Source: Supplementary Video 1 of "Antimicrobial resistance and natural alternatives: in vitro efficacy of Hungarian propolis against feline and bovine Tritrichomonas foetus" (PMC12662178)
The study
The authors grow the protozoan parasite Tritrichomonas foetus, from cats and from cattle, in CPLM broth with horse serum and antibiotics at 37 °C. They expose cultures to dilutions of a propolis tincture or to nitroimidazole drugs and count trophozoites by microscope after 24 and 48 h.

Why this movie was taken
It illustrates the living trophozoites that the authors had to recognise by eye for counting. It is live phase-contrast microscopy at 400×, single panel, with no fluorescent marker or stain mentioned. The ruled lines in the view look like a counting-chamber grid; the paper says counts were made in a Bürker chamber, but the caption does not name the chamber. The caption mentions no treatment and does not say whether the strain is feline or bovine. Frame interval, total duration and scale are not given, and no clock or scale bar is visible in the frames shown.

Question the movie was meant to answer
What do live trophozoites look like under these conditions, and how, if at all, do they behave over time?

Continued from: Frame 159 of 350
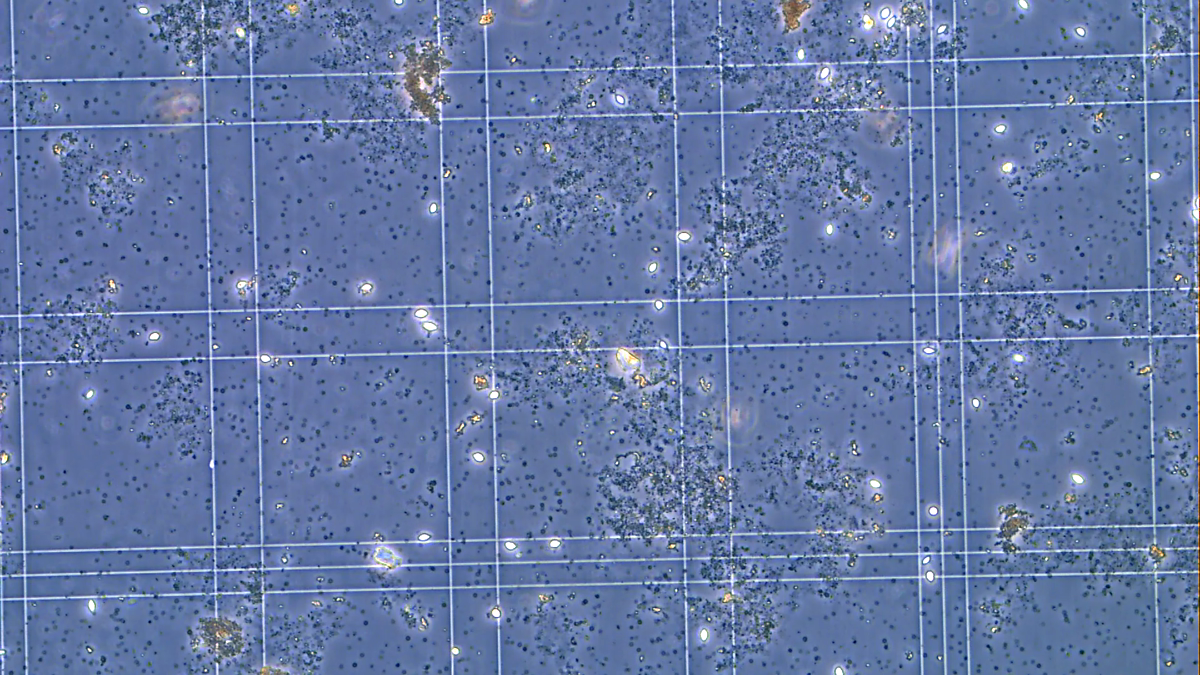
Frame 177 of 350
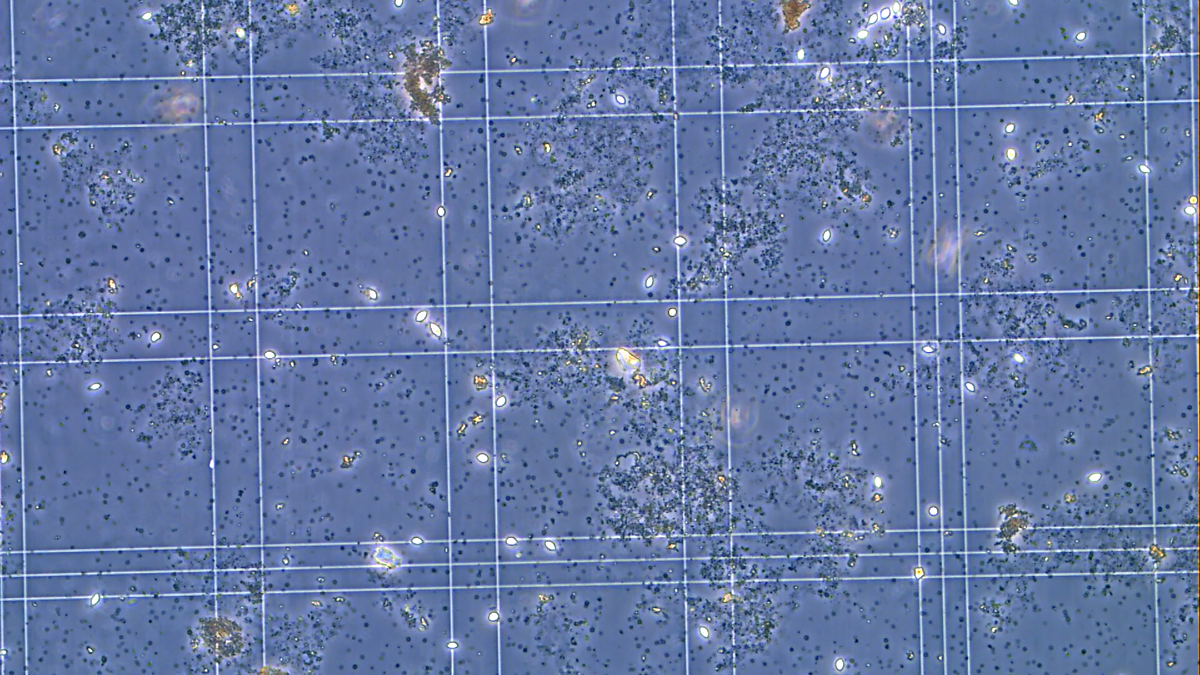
Close contacts among the swimming trophozoites keep changing. The touching pair left of centre begins to loosen, its lower member edging away to leave a thin gap, which makes slow sliding or brief contact likelier than firm adhesion. At the lower right, the two converging spindles give way to one compact outline. They have probably stacked at different depths, or one has left the focal plane; fusion is not shown, and only reappearance of two bodies would settle it.

At the top right, the tight group strings out into a loose row, so it was not firmly bound. Just below, two cells draw closer, and each shortens to a near circle and lengthens again at different times, as independently rolling rigid bodies would.

In the right half, one spindle rocks repeatedly while advancing about one body length, probably through uneven flagellar thrust. Of the two stationary cells near it, the one among the granules keeps rocking in place, which fits a living, held cell. The other and the persistent round cell remain unchanged, their condition unresolved.

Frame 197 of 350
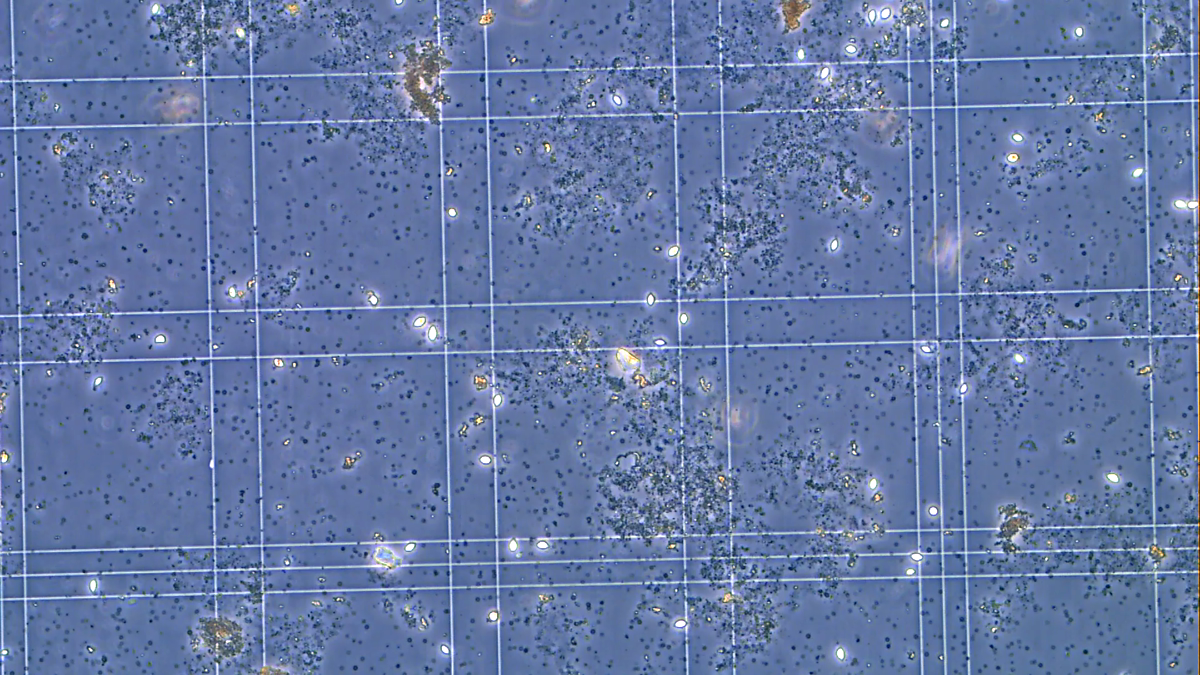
The two trophozoites that had merged into one outline at the lower right are separate again: two bodies appear partway through the interval and end just apart. Since two spindles were seen converging there, the simplest reading is that they overlapped at different depths, or one left focus, and then swam on. Neither fusion nor division is needed to explain it.

The pair left of centre does not complete the separation I suggested last time. Its members stay close, shifting together by less than a body length while changing their relative angle, so brief adhesion and slow sliding both remain possible.

Elsewhere the trophozoites keep swimming independently. At the bottom, one cell moves over a body length while swinging from steep to nearly flat; another, at the right, advances about as far the opposite way. At lower centre, two neighbours close their gap as one turns upright, probably under uneven flagellar thrust. The persistent round cell stays unchanged despite this nearby activity.

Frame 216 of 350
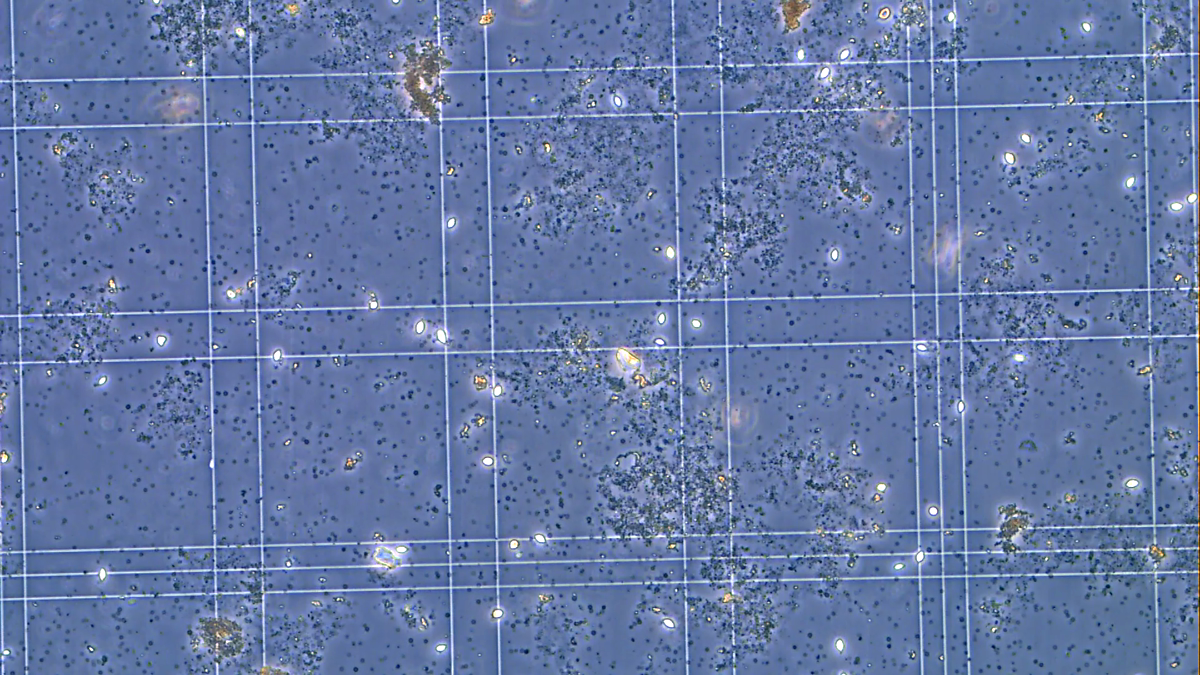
Touching trophozoites separate again, showing that even a long contact can be undone. The pair left of centre, together for several intervals, now parts as the lower cell edges away, leaving a gap of about half a body length. This favours slow sliding or weak, reversible adhesion over firm attachment. At the right edge, a second doublet bends from a straight line into an angle before a narrow gap opens. The two cells that overlapped at the lower right also move further apart, supporting the reading that they crossed at different depths.

Swimming remains independent: in the right half, one spindle moves down along the grid lines by about a body length, while another travels sideways by about the same distance, steepening and then flattening, probably under uneven flagellar thrust. The stationary cell beside the grid lines, which had held its posture, shifts slightly and pivots flatter. It creeps the opposite way to the weak drift of nearby loose granules, so weak activity of its own or loose tethering could explain this. The persistent round cell remains unchanged.

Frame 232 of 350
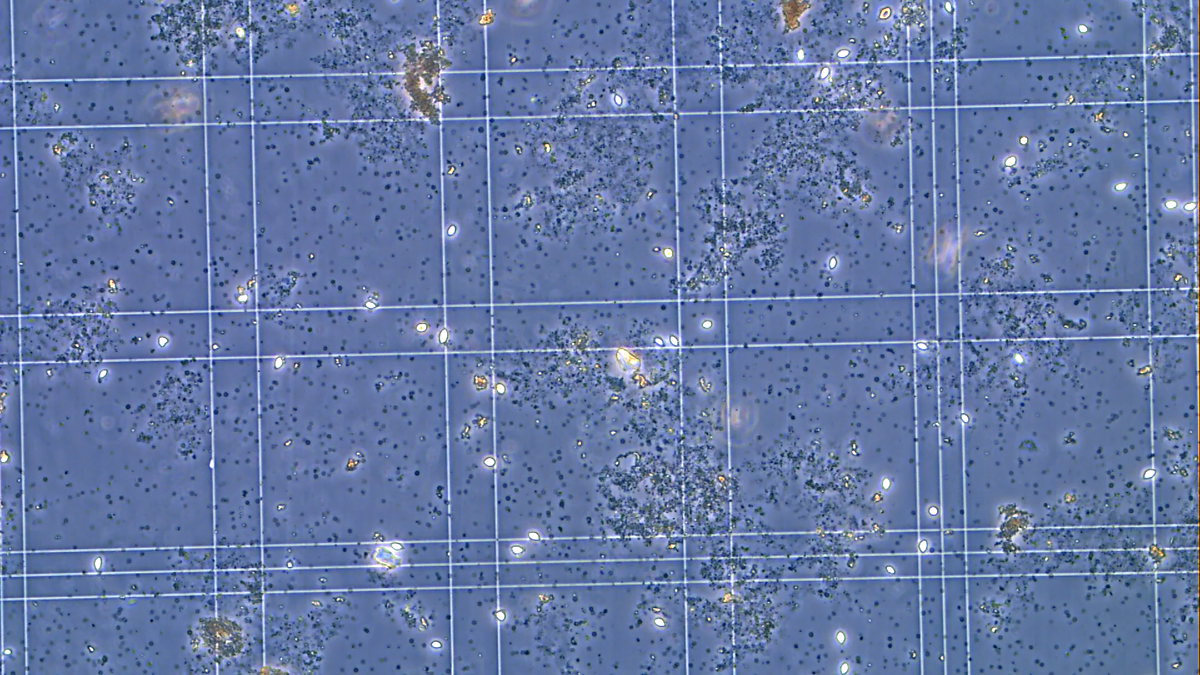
The trophozoites keep swimming and rolling, and one of them repeats the end-on turn. Below the centre, the left cell of a close pair goes from a circle to a steep spindle, back to a small circle, then opens nearly flat as its neighbour draws closer. Cycling between these outlines fits a rigid body rotating under flagellar thrust and weakens the pseudocyst alternative for such briefly round cells.

Near the centre, one spindle swings oblique and slides down past its neighbour, so two stacked cells end side by side. No lasting attachment is needed to explain this brief close contact. The pair left of centre does not part further: its gap holds while the left cell rolls and the right one turns upright, so they spin independently without making much headway.

In the right half, one spindle advances more than a body length as it turns from flat to oblique. The persistent round cell stays unchanged, its condition still unresolved.

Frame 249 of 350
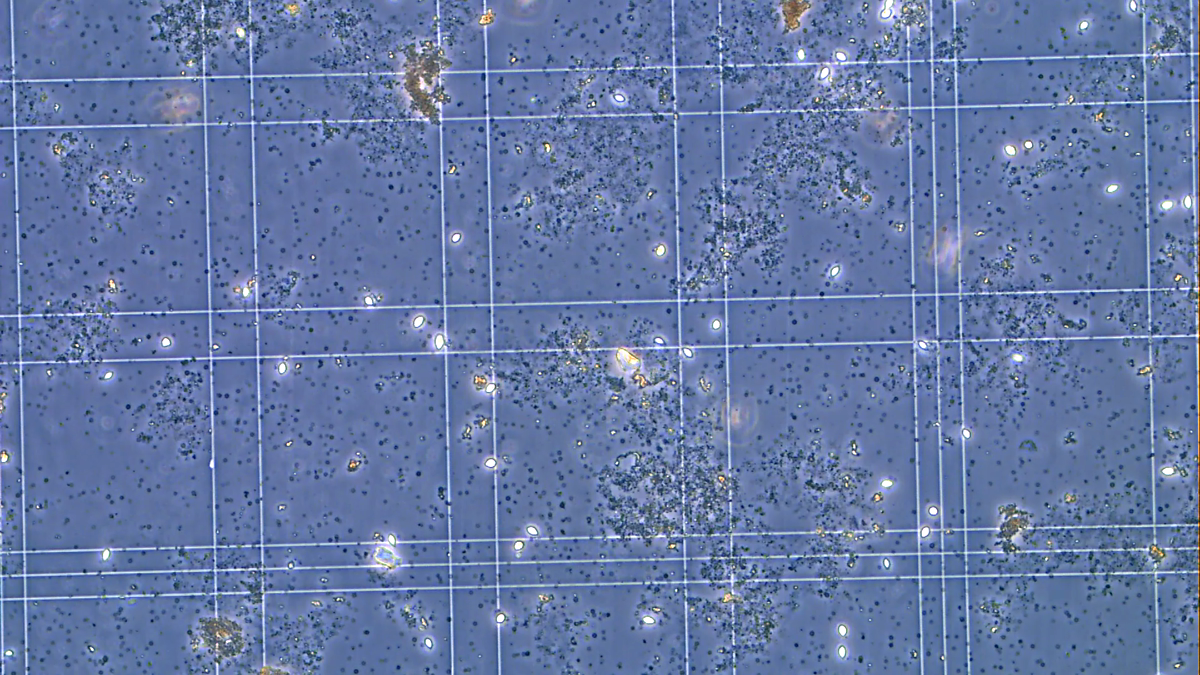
The trophozoites go on swimming and tumbling, and their brief pairings continue to form and dissolve. At the upper right, one of two neighbours lengthens from a small circle to a spindle, meets the other, then shortens again as it slides round from above to beside it, leaving a narrow gap. Sliding while rolling explains this better than firm adhesion, although overlap at different depths is possible. The two central cells that had ended side by side also part, one swimming off obliquely, which supports a passing contact. By contrast, two cells at the bottom draw closer.

Headings remain independent: near the right edge one spindle swings flat early, then advances over a body length sideways, while another rocks down along the grid line by about one length. This probably reflects uneven flagellar thrust.

A spindle rises to within a narrow gap of the persistent round cell, which again neither moves nor opens out. It may be resting, attached or a pseudocyst.

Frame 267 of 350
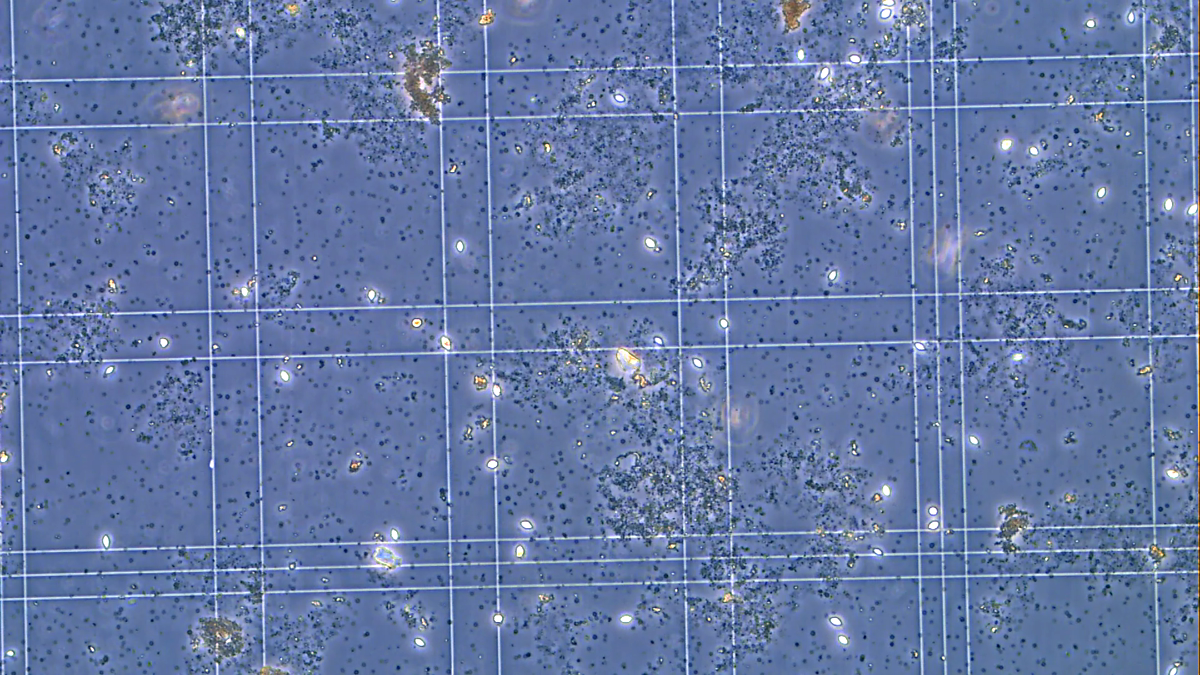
Trophozoites keep exchanging partners as they swim, and the persistent round cell at the lower right now has one against it. The neighbouring spindle slides underneath it until their outlines nearly or actually touch, and it looks rounder there, probably tipped toward end-on. The round cell neither shifts nor opens out, so it is not easily pushed. That favours attachment to the surface, but a resting cell or pseudocyst remains possible.

Other pairs loosen. The upper-right neighbours that slid around each other separate to nearly two body lengths between centres, supporting a passing contact. At lower centre, two cells part while the lower one swings from oblique to flat to upright. Left of centre, one cell flattens, then shrinks to a small circle with a dark centre as its partner edges away, again fitting a rigid body turning end-on.

At the bottom, one cell swims about one and a half body lengths, far more than the slight creep of loose granules, while two others to its right tilt and draw slightly closer. Flagella, the likely drivers, remain unresolved.

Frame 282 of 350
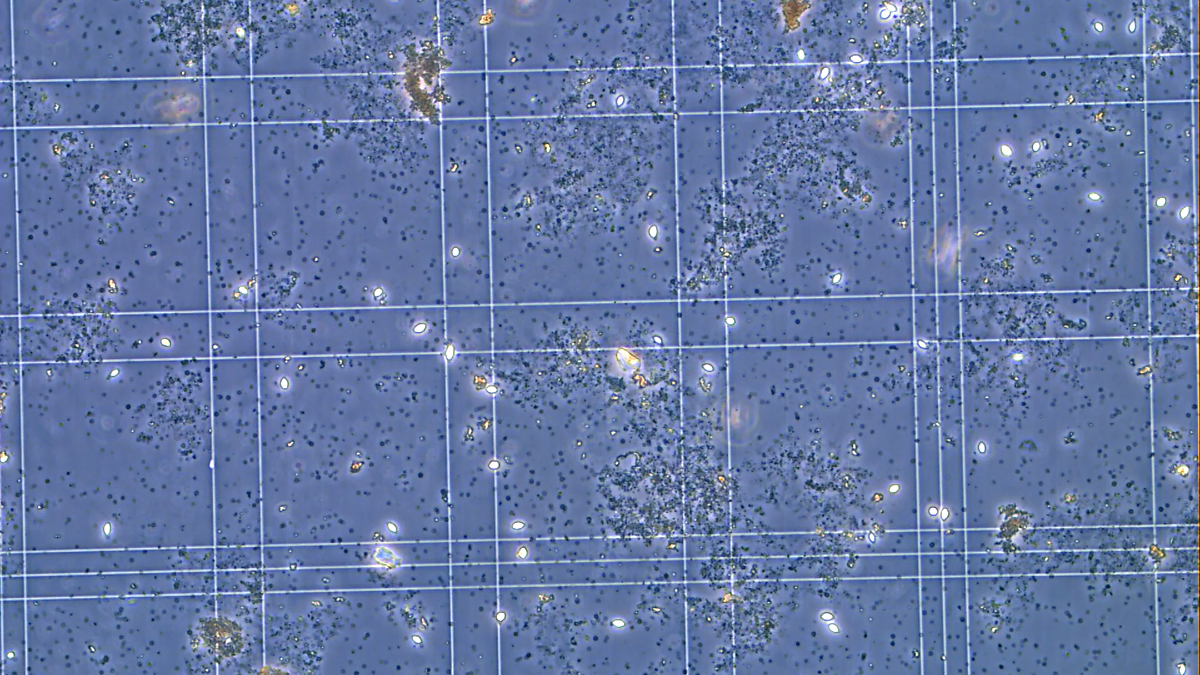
The trophozoites keep swimming and tumbling, and the cell left of centre that had shrunk to a dark-centred circle reopens. It becomes a spindle almost at once, steepens, then settles oblique while barely advancing. This quick return supports end-on tipping under flagellar thrust over pseudocyst formation. Further down toward the centre, another cell shortens to a circle midway and then opens nearly flat, so the turns remain out of step.

At the lower right, the neighbour of the persistent round cell slides from beneath it to its side, staying very close or touching. The round cell holds its position throughout, which again fits anchorage to the surface, though a resting cell or pseudocyst is possible. The neighbour's changing position argues against a rigid bond between the two.

At the bottom, two spindles turn flatter and almost touch; their approach is not division. Elsewhere, cells cover up to about a body length in mixed directions past fixed clumps, while the two slow cells by the grid lines hardly shift.

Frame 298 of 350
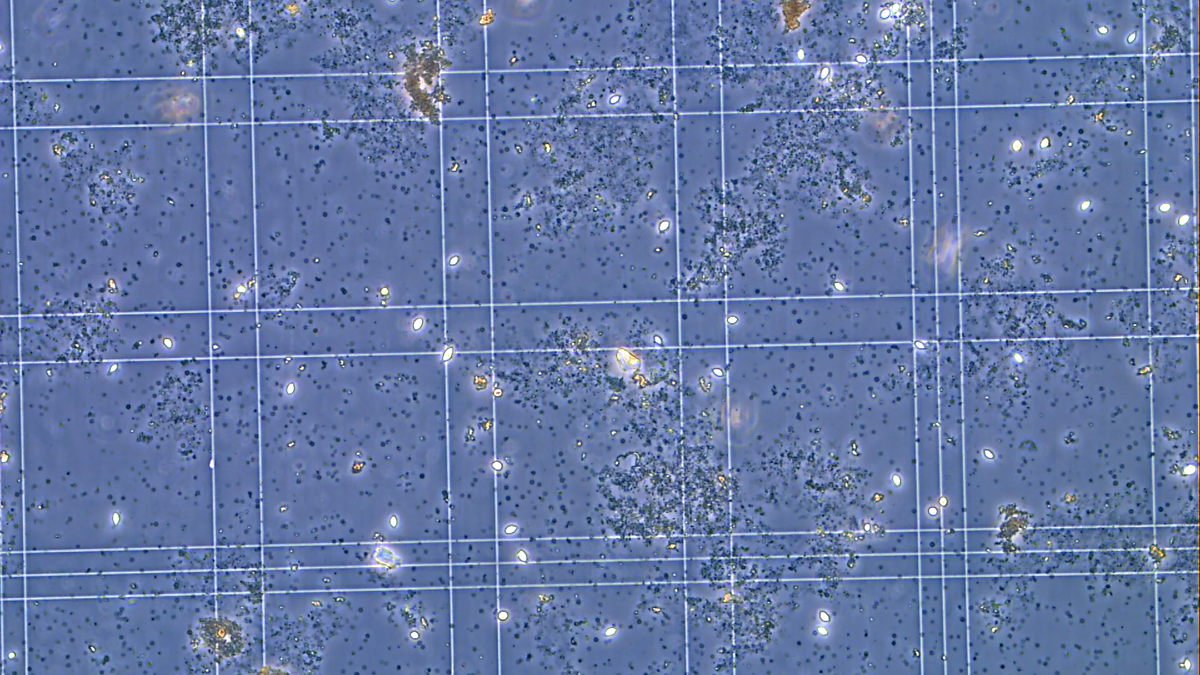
The trophozoites keep swimming and turning, and the neighbour of the persistent round cell at the lower right continues to work its way around it. Having lain alongside, it overlaps or touches the round cell, then slides up to its upper flank and ends with little or no gap, while the round cell holds its position. Such free sliding around a stationary partner again argues against a rigid bond; the round cell may still be attached, resting or a pseudocyst.

Just above and to the left, another cell shrinks to a small circle early on, reopens almost at once and then swings to a steep tilt, advancing less than a body length. This is rapid end-on tipping, probably under flagellar thrust.

Of the two slow cells by the grid lines, the one farther right, among the granules, swings from flat to oblique, partly back and to oblique again with almost no displacement, so it is probably alive but held in place. The other remains unchanged. Elsewhere, cells move up to about one body length in mixed directions past fixed clumps.

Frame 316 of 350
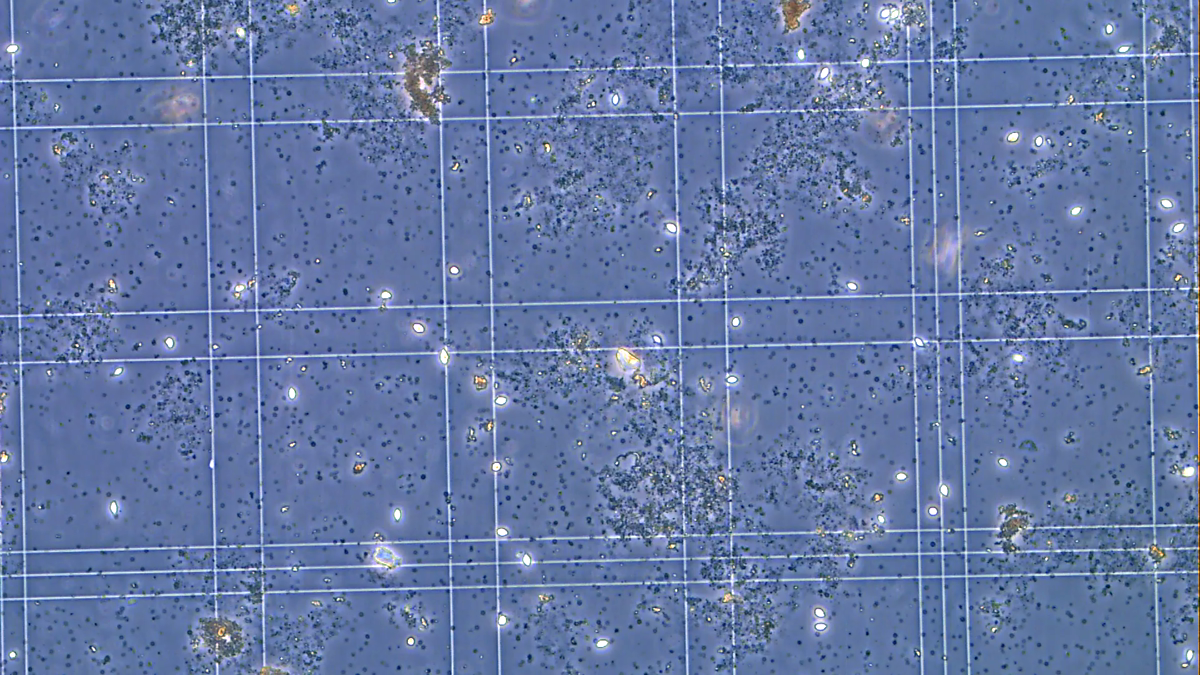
The neighbour of the persistent round cell at the lower right finally swims clear. It turns upright and moves away along the grid line, leaving a narrow gap, while the round cell neither shifts nor opens out. The long contact was therefore reversible, most simply a trophozoite sliding past an obstacle; the round cell may be anchored, resting or a pseudocyst.

Other trophozoites keep swimming on separate headings. Nearby, one advances about a body length past fixed clumps. At the upper right, one swings from flat to steep and partly back while moving less than a length, and at the right edge a close pair turns out of step as its gap widens slightly. This again fits independently beating, unresolved flagella.

The slow cell among the granules keeps rocking between oblique and flat without moving, and its counterpart on the grid lines now also tilts slightly. Rocking without progress suggests a living cell held in place rather than death. At the bottom, the close pair stays together, so brief adhesion or overlap remains possible there.

